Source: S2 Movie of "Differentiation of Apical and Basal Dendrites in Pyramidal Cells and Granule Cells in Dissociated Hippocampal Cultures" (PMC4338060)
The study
The authors grow dissociated hippocampal neurons from newborn (P0) ICR mice and use long-term live imaging and dendrite tracing to compare how pyramidal cells and dentate granule cells develop their dendrites. The longest dendrite of a neuron is called its principal dendrite; the others are called minor dendrites.

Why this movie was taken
It is one of several movies started at different culture ages; this one starts at 13 days in vitro (DIV 13). No experimental treatment is described for these cells. Two panels: a pyramidal cell on the left and a granule cell on the right, as labelled. Both neurons express GFP, which fills the cell and shows its shape; here the signal appears dark on a pale background. Spinning-disc confocal imaging at 37°C. The printed clock runs from 0.0 to 73.0 hr over 147 frames, which fits one frame every 30 min. No scale bar is visible and no scale is stated.

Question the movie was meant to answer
What, if anything, changes in the dendrites of each cell type over about three days from DIV 13, and how do the two cell types compare?

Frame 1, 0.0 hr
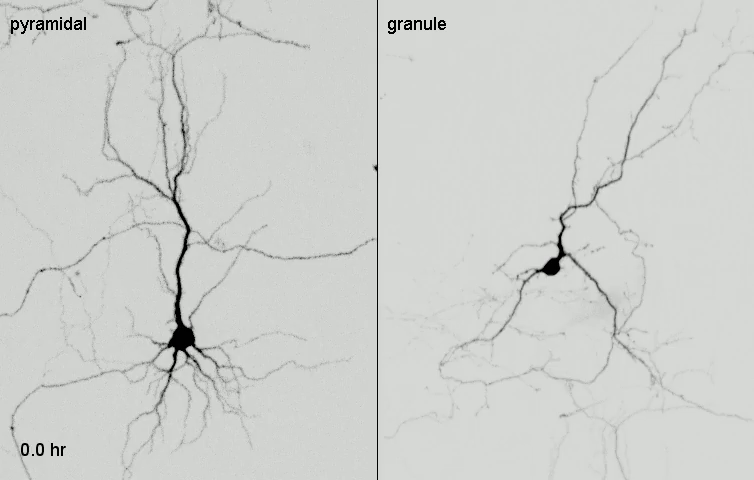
Each neuron has already built a polarised dendritic tree, in a dish without the layered hippocampal tissue that would normally orient it. Dendrites are microtubule-filled branches that collect synaptic input. Tubulin, membrane and cargo delivered from the soma sustain them, while actin at the tips and side twigs drives extension and retraction. The balance between these sets each branch's length and calibre.

The pyramidal cell has committed most of its calibre to one principal dendrite, a thick, tapering trunk that gives off oblique branches and then splits into a distal tuft, much like an apical dendrite in tissue. Many thinner minor dendrites fan from the opposite side of its soma like basal dendrites. The granule cell's rounded soma carries a shorter principal stem that soon divides into several long, slender branches, but at least two substantial minor dendrites also persist. Granule cells in the mature dentate gyrus usually lack basal dendrites, so this tree is not fully typical. Some fine, faint fibres are probably axons, which GFP alone cannot distinguish.

The movie asks whether these arbors still grow, prune or redistribute material after DIV 13, and whether principal and minor dendrites fare differently in the two cell types. One frame cannot show which branches are stable.

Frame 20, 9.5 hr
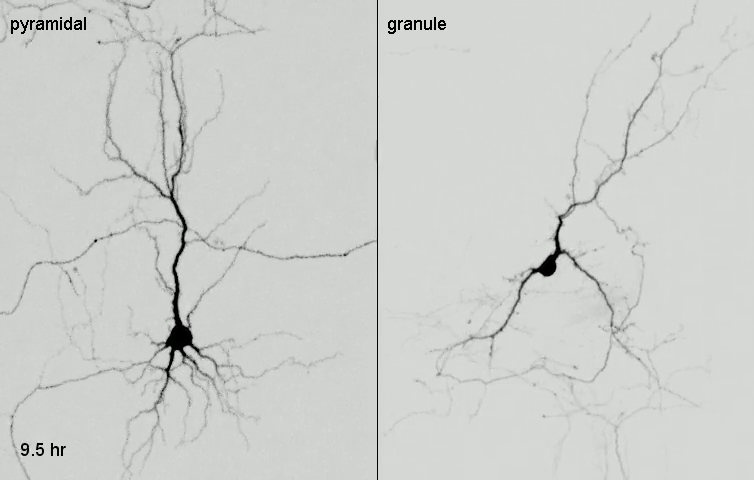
Both neurons hold their main branches in place and remodel mostly at the tips and fine twigs, as expected if bundled microtubules stabilise the shafts while actin keeps the ends exploratory. The pyramidal trunk and basal fan keep their layout. In its distal tuft, though, one branch tip with a growth-cone-like swelling advances during the first 5 hr, while a branch on the opposite side retracts, so local growth and loss coexist in one arbor.

The granule cell is already testing its left-hand minor dendrite: a swollen-tipped side branch lengthens from 1 hr, shrinks back by about 4 hr, then regrows from the same stretch to reach a crossing fibre by 9.0 hr. A fine process beside the soma shortens, and the long thin extension beyond the other minor dendrite draws its tip back step by step. The rest of that arbor does not dim, so this is probably true retraction, although a tip drifting out of focus cannot be excluded.

Along the long, thin fibre crossing the pyramidal trunk, a swelling pauses beside the trunk at 5.0-6.0 hr and then moves away from it by 9.5 hr. It is probably a travelling package of cytoplasm in an axon, although its cargo and parent cell are unknown.

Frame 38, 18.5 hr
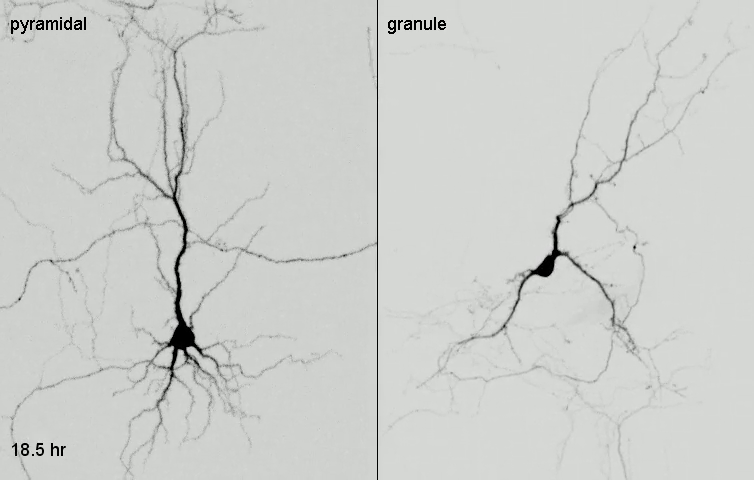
Both cells keep the same primary dendrites and remodel mainly at the fine level, strengthening the idea that shafts are settled in position by DIV 13. The pyramidal trunk and basal dendrites persist, but its tuft is still active: a swelling sits at the tuft's main fork from about 9 to 17 hr, and between 11.5 and 15 hr a swollen tip advances along the tuft's outer branch as a new twig.

The granule cell changes more. Its soma goes from a rounded bulge to a tapered body aligned between the principal stem and the left-hand minor dendrite. That dendrite now carries about 1.7 times the GFP it held at the start, while the other minor dendrite has barely changed. GFP diffuses freely inside a cell, so the imbalance suggests this one dendrite is gaining volume, and the soma may taper because its base is widening; altered tension could also contribute. The first side branch there fades after about 13 hr, and a second sprouts nearer the soma from 13.5 hr, as if one trial replaced the other. Twigs also crowd along the distal part of the other minor dendrite, so minor dendrites are adding material as well as pruning.

The swelling in the fibre crossing the pyramidal trunk travels onward in stop-and-go fashion: almost still until 12.5 hr, a jump by 14.0 hr, then slower progress. Such pauses suggest intermittent bulk transport, though the motor and cargo remain unknown.

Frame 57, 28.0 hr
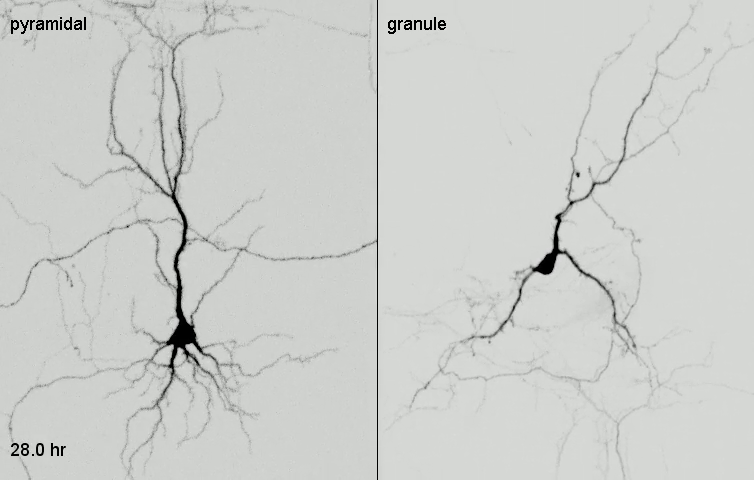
The granule cell is extending and pruning twigs on the same minor dendrite. Its left-hand minor dendrite pushes a distal tip outward behind a growth-cone-like swelling, clearest from 23.0 to 26.5 hr. The downward side branch nearer the soma draws back by 21.5 hr, makes one more brief knob-tipped attempt at 22.5-23.0 hr, and is gone by 23.5 hr. The earlier gain there was therefore transient, probably because actin-driven outgrowth was never stabilised by microtubules or lasting contacts. The parent shaft and soma hold their shape, so turnover remains local. On the principal dendrite, a side branch of the main distal branch extends behind its own swollen tip, so growth is not confined to minor dendrites.

The pyramidal cell keeps its trunk, tuft branches and basal fan. Beside its tuft, a thin process with a dark leading tip advances rapidly away between 21.5 and 26.5 hr, leaving a long fine fibre by 28.0 hr. Its length and speed suggest an axon, possibly from another neuron, rather than new apical dendrite.

The travelling swelling in the fibre crossing the trunk reaches the edge of view at 19.0 hr and passes out of it, still compact. Another swelling moves the same way toward the trunk from 19.0 to 20.5 hr, which would fit repeated one-way traffic.

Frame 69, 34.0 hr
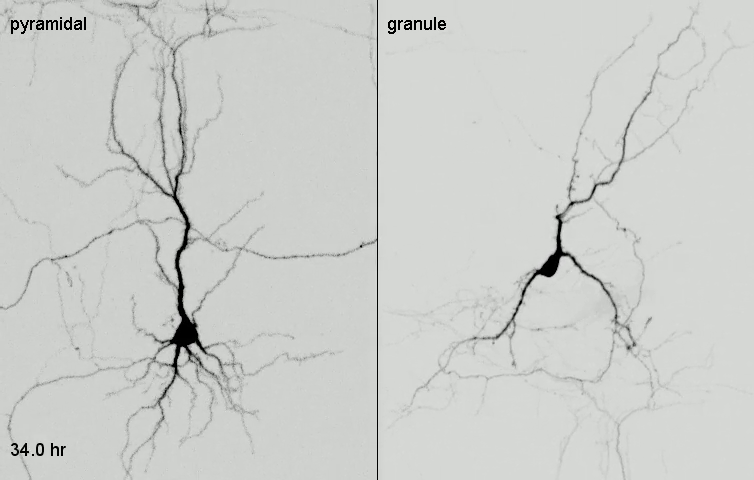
The granule cell is probing again from the same minor dendrites, so these branches remain active growth sites. On the left-hand one, a new downward side branch sprouts by about 31 hr and lengthens through 34.0 hr, close to where the earlier branch was lost. Local cytoskeleton or membrane supply may make this stretch prone to re-sprouting, but this branch may not last either. At the end of the other minor dendrite, a dark, growth-cone-like swelling forms near 29.5 hr, lingers for two to three hours, then sends a short process outward.

The principal dendrite is growing too. The side branch on its main distal branch, only a short twig at the start, curves back by 30-31 hr and reaches its parent branch further out, closing a loop in projection; whether the two touch is unknown. A swollen-tipped twig on the left branch withdraws by about 31 hr, and short, filopodium-like spurs at the stem's bend come and go. Actin probably drives these brief trials.

The pyramidal cell's trunk, tuft and basal fan keep their layout, but a small branched twig sprouts from its soma between the trunk and the basal fan from about 30 hr. The contrast is now mainly one of how much fine growth occurs, with main branches stable in both cells.

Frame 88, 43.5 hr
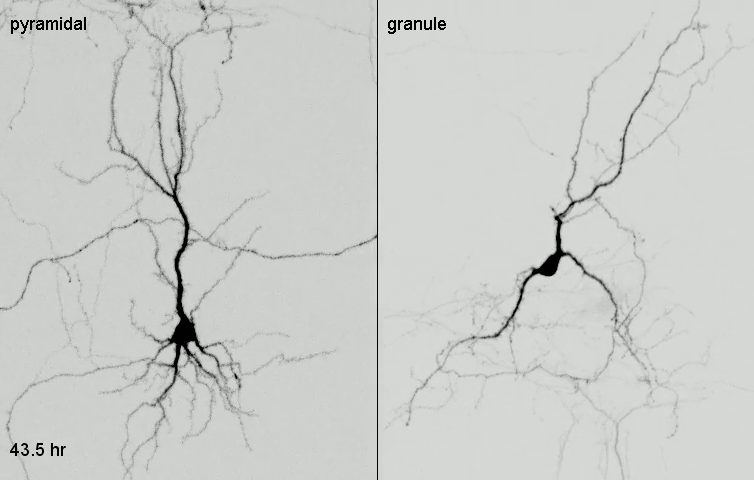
The granule cell carries its new side branch quickly to full length, then thins it. On the left-hand minor dendrite, the downward branch reaches the fine fibre below by about 35 hr, passes just beyond it by 36 hr and holds there until about 41 hr; the GFP it contains then falls by about half by 43.5 hr, although the branch stays traceable. The fibre may lie at another depth, so contact is uncertain. Its parent meanwhile strengthens: the left-hand minor dendrite holds about 2.5 times its starting GFP by 35-38 hr, while the other minor dendrite has changed little, and its distal tip advances again behind a dark swelling from about 39 hr. The cell is probably building up this one dendrite while material in the side branch ebbs.

At the other minor dendrite, a growth-cone-like swelling moves along the distal end at 37.5-39 hr and then disperses. Just beyond, a slender process grows out from about 36 hr and curves well past that region by 43.5 hr. Its parent is not certain among the fibres crossing there.

The pyramidal cell keeps its trunk and basal fan, but a dark-tipped process descends beside the tuft from about 38 hr onward. It could be a tuft twig or a passing axon, so pyramidal twig growth cannot be excluded.

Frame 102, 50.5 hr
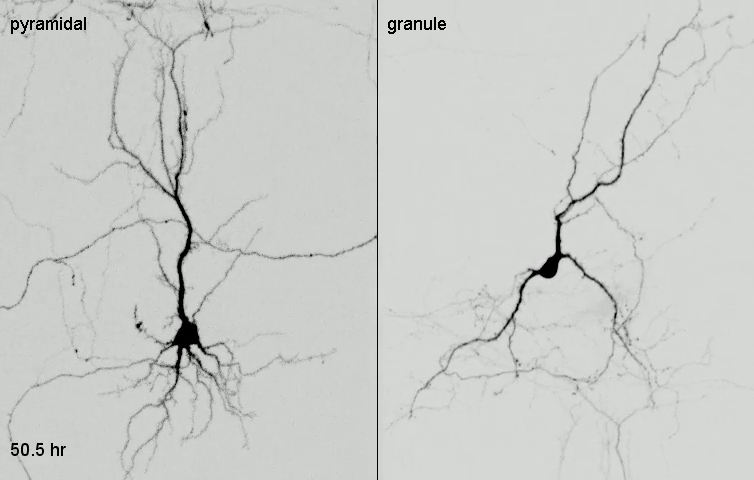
The granule cell refills the fine branches it had thinned and keeps what it had extended. On its left-hand minor dendrite, the downward side branch recovers from about 46 hr, and by 50.5 hr is thicker than before with dark swellings near its end, so thinning did not commit it to loss, perhaps because some of its cytoskeleton remained. The same dendrite's distal tip keeps advancing to about 47.5 hr, then gives back part of the gain by 50.5 hr. The slender curved process beyond the other minor dendrite grows fainter but holds its length. Beside the soma's right-hand arbor, a long fine process of uncertain origin now advances behind a small dark tip, clearest from 44.5 hr, and a swelling forms near the tip of the principal dendrite's left branch.

The pyramidal cell keeps its trunk and basal fan, but local change is now clear on a curved fine process beside the soma. Small swellings appear there at about 46 hr and gather into one dark varicosity by 49 hr. It could be cytoplasm gathering before outgrowth, a stalled growth cone, or early local degeneration. Beside the tuft, the descending process thins without shortening, while a second, much thicker dark-ended process reaches the tuft's outer branch from the edge of view by 48 hr.

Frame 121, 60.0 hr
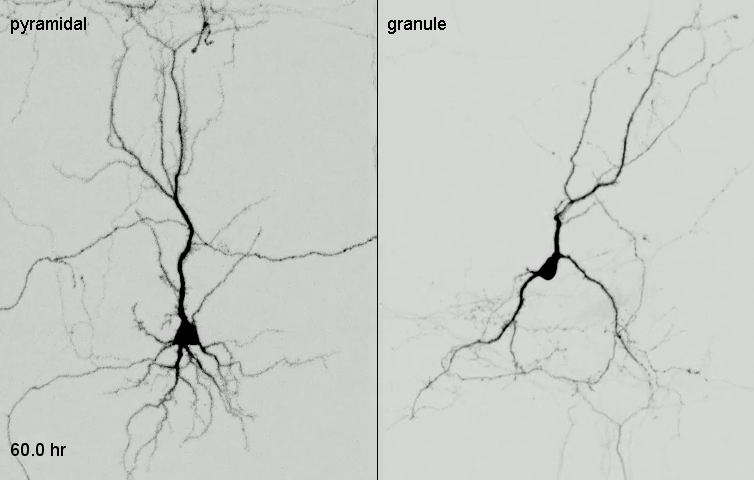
The pyramidal cell clears the varicosity on the fine process beside its soma without losing the process. The swelling shrinks from about 54.5 hr and is gone by 56 hr, leaving a thin, curved branch with short side twigs by 60.0 hr. That weakens my suggestion of early degeneration and favours a stalled growth cone or a temporary pool of cytoplasm that was redistributed, perhaps into the twigs. Near the top of the tuft, the thick dark-ended process sends a thin tip down at 52.0 hr, shortens by about 57 hr, then regrows as a forked process by 60.0 hr; its parent is still unclear. A swelling also runs down the thinner descending process at 57-58.5 hr, so that process is still being supplied.

The granule cell's downward side branch survives. Its end swells strongly at 52.5-53.5 hr, then slims as the branch bends along the crossing fibre, possibly guided by adhesion to it, though they may lie at different depths. A dark-tipped process now also extends from the principal dendrite's distal right branch. Beyond the right-hand minor dendrite, a twig with a dark tip starts outward from about 54 hr. To the right of the soma, the fine process of uncertain origin keeps advancing.

Main dendrites persist in both cells, so twig turnover is not restricted to granule cells or minor dendrites.

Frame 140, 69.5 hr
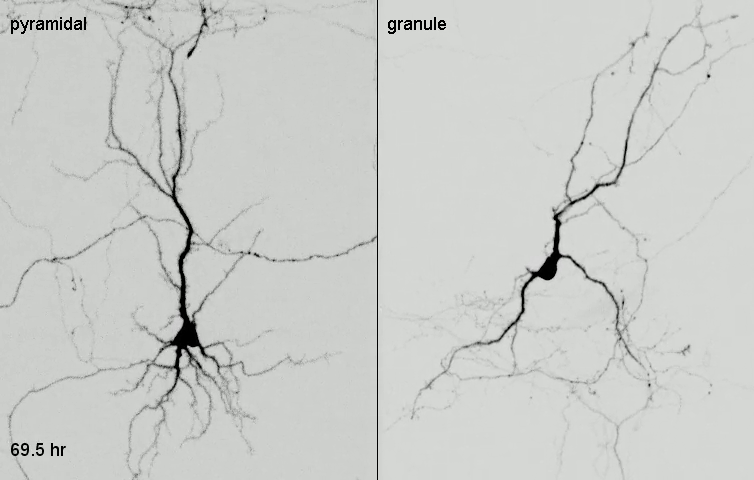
Both neurons keep their framework and continue remodelling at the ends of branches, so late turnover has not given way to wholesale growth or pruning. In the pyramidal cell, the trunk, tuft branches and basal fan persist. The curved process beside its soma survives with fainter side twigs, so any material from the vanished varicosity did not build a lasting new branch. Near the tuft, the forked process of uncertain parentage thins into a beaded form by 65.0-66.5 hr, then gains a bulbous tip by 68.0 hr and extends as a thicker, tapered end, suggesting a growth cone that stalled and refilled. The older, thin descending process beside it holds its length until about 64 hr, then withdraws by about 68 hr.

The granule cell keeps its downward side branch, now slimmer. A dark swelling gathers at the tip of its principal dendrite's left branch, and another appears along the thin branch to the right. The fine process right of the soma reaches the edge of view, and its sustained advance favours an axon. Beyond the right-hand minor dendrite, the dark-tipped twig advances until about 63 hr and then stalls, its shaft fading behind a small dark tip. From about 67.5 hr a second twig pushes out from nearby with a larger swollen tip, so the dendrite appears to switch its growth from one trial to another.

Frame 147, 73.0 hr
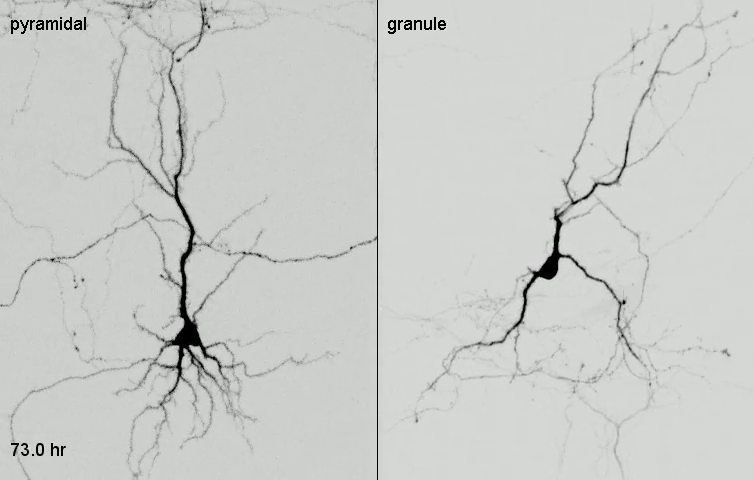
Both neurons end the three days with the main dendrites they had at DIV 13, while fine processes are still advancing and refilling. Near the pyramidal tuft, the thick, dark-ended process thins from about 71 hr, and its small dark tip turns toward the neighbouring tuft branch, lying close beside it by 73.0 hr. The growth cone is probably spending its pooled cytoplasm on thin, steered extension; contact and parentage remain unproven. On an oblique dendrite beside the trunk, a swollen twig darkens from about 71.5 hr.

In the granule cell, the second dark-tipped twig beyond the right-hand minor dendrite keeps advancing to 73.0 hr, and a swelling forms at that dendrite's bend, perhaps a new twig starting. The swellings on the principal dendrite's left tip and on the thin right branch shrink, so those were transient stores of material.

The lasting change is in how the granule cell divides its material. The left-hand minor dendrite ends with about 2.7 times its starting GFP, against about 1.2 times for the right-hand one, so it has probably thickened selectively, and the looped side branch on the principal dendrite has survived. Minor dendrites persist in both cells, with no wholesale pruning; one cell of each type cannot establish a general difference in turnover.

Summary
Each neuron keeps a stable framework, probably microtubule-supported, while its twigs and tips, probably actin-driven, test new positions. The pyramidal cell holds its thick principal trunk, main tuft branches and basal fan from 0.0 to 73.0 hr. Its changes are local: a tuft tip advances while another retracts in the first 5 hr, a tuft twig advances at 11.5-15 hr, a twig sprouts from the soma from about 30 hr, and a varicosity beside the soma forms at about 46-49 hr and clears by 56 hr. Near the tuft, a thick process of uncertain parentage repeatedly extends, thins and refills.

The granule cell also keeps its principal stem and two main minor dendrites, but it builds up one of them. Its left-hand minor dendrite gains about 1.7 times its starting GFP by 18 hr and 2.7 times by 73 hr, while the right-hand one gains only about 1.2 times. The soma tapers toward the favoured dendrite by 18.5 hr. That dendrite's tip advances at 23-28 hr and again at 39-47 hr, then partly retreats. Side branches there come and go until one sprouts by about 31 hr, thins, refills by 50.5 hr and survives. The principal dendrite gains a lasting side branch that loops back to its parent by 30-31 hr. The right-hand minor dendrite loses a long distal extension by about 19 hr, then makes new twigs.

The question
The movie answers partly. After DIV 13, fine branches change more than primary dendrites, and both cells keep principal and minor dendrites throughout (0.0, 43.5 and 73.0 hr). Neither cell replaces its principal dendrite, whereas in the study's movie started at DIV 4 the longest dendrite of both cells changes repeatedly. The pyramidal cell retains one dominant trunk with many basal dendrites; the granule cell retains fewer, substantial minor dendrites, one of which lengthens and probably thickens. No wholesale pruning of minor dendrites occurs, although granule basal dendrites usually regress with maturation in tissue (PMC3492458). The granule cell's own branches seem more changeable; in slice cultures, newborn granule cells likewise extend and retract dendrites far more than older ones (PMC5335612). Overlapping fibres obscure ownership, no lengths were traced, and one cell per type cannot establish a difference.

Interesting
1. The granule cell re-sprouts side branches along one stretch of its left-hand minor dendrite at least three times (1-9, 13.5-23 and from 31 hr), and only the last persists, even after losing about half its GFP (40-45 hr). Local cytoskeletal remnants or contacts may favour regrowth. The re-sprouting is fairly certain; the cause is a guess. Imaging labelled microtubules, actin and synapses, then cutting the branch by laser, would test it.

2. The granule soma tapers toward the left-hand minor dendrite while that dendrite alone more than doubles its GFP. Freely diffusing GFP should rise equally everywhere if only expression changed, so selective growth in volume is likely; a change of focus is less likely but possible. Selective material supply could explain it. Measuring volume in z-stacks and tracking the Golgi and cargo delivery would test it.

3. Swellings travel, stall and disperse, as in the fibre crossing the pyramidal trunk (5.0-19.0 hr, when one leaves the view) and beside the pyramidal soma (46-56 hr). They may be mobile cytoplasmic stores, or resemble the actin-rich waves that move along neurites of young hippocampal neurons (PMC5372798); GFP fill cannot tell. Confidence in a link to growth is low. Faster imaging with actin, organelle and membrane markers, plus motor inhibition, would test it.

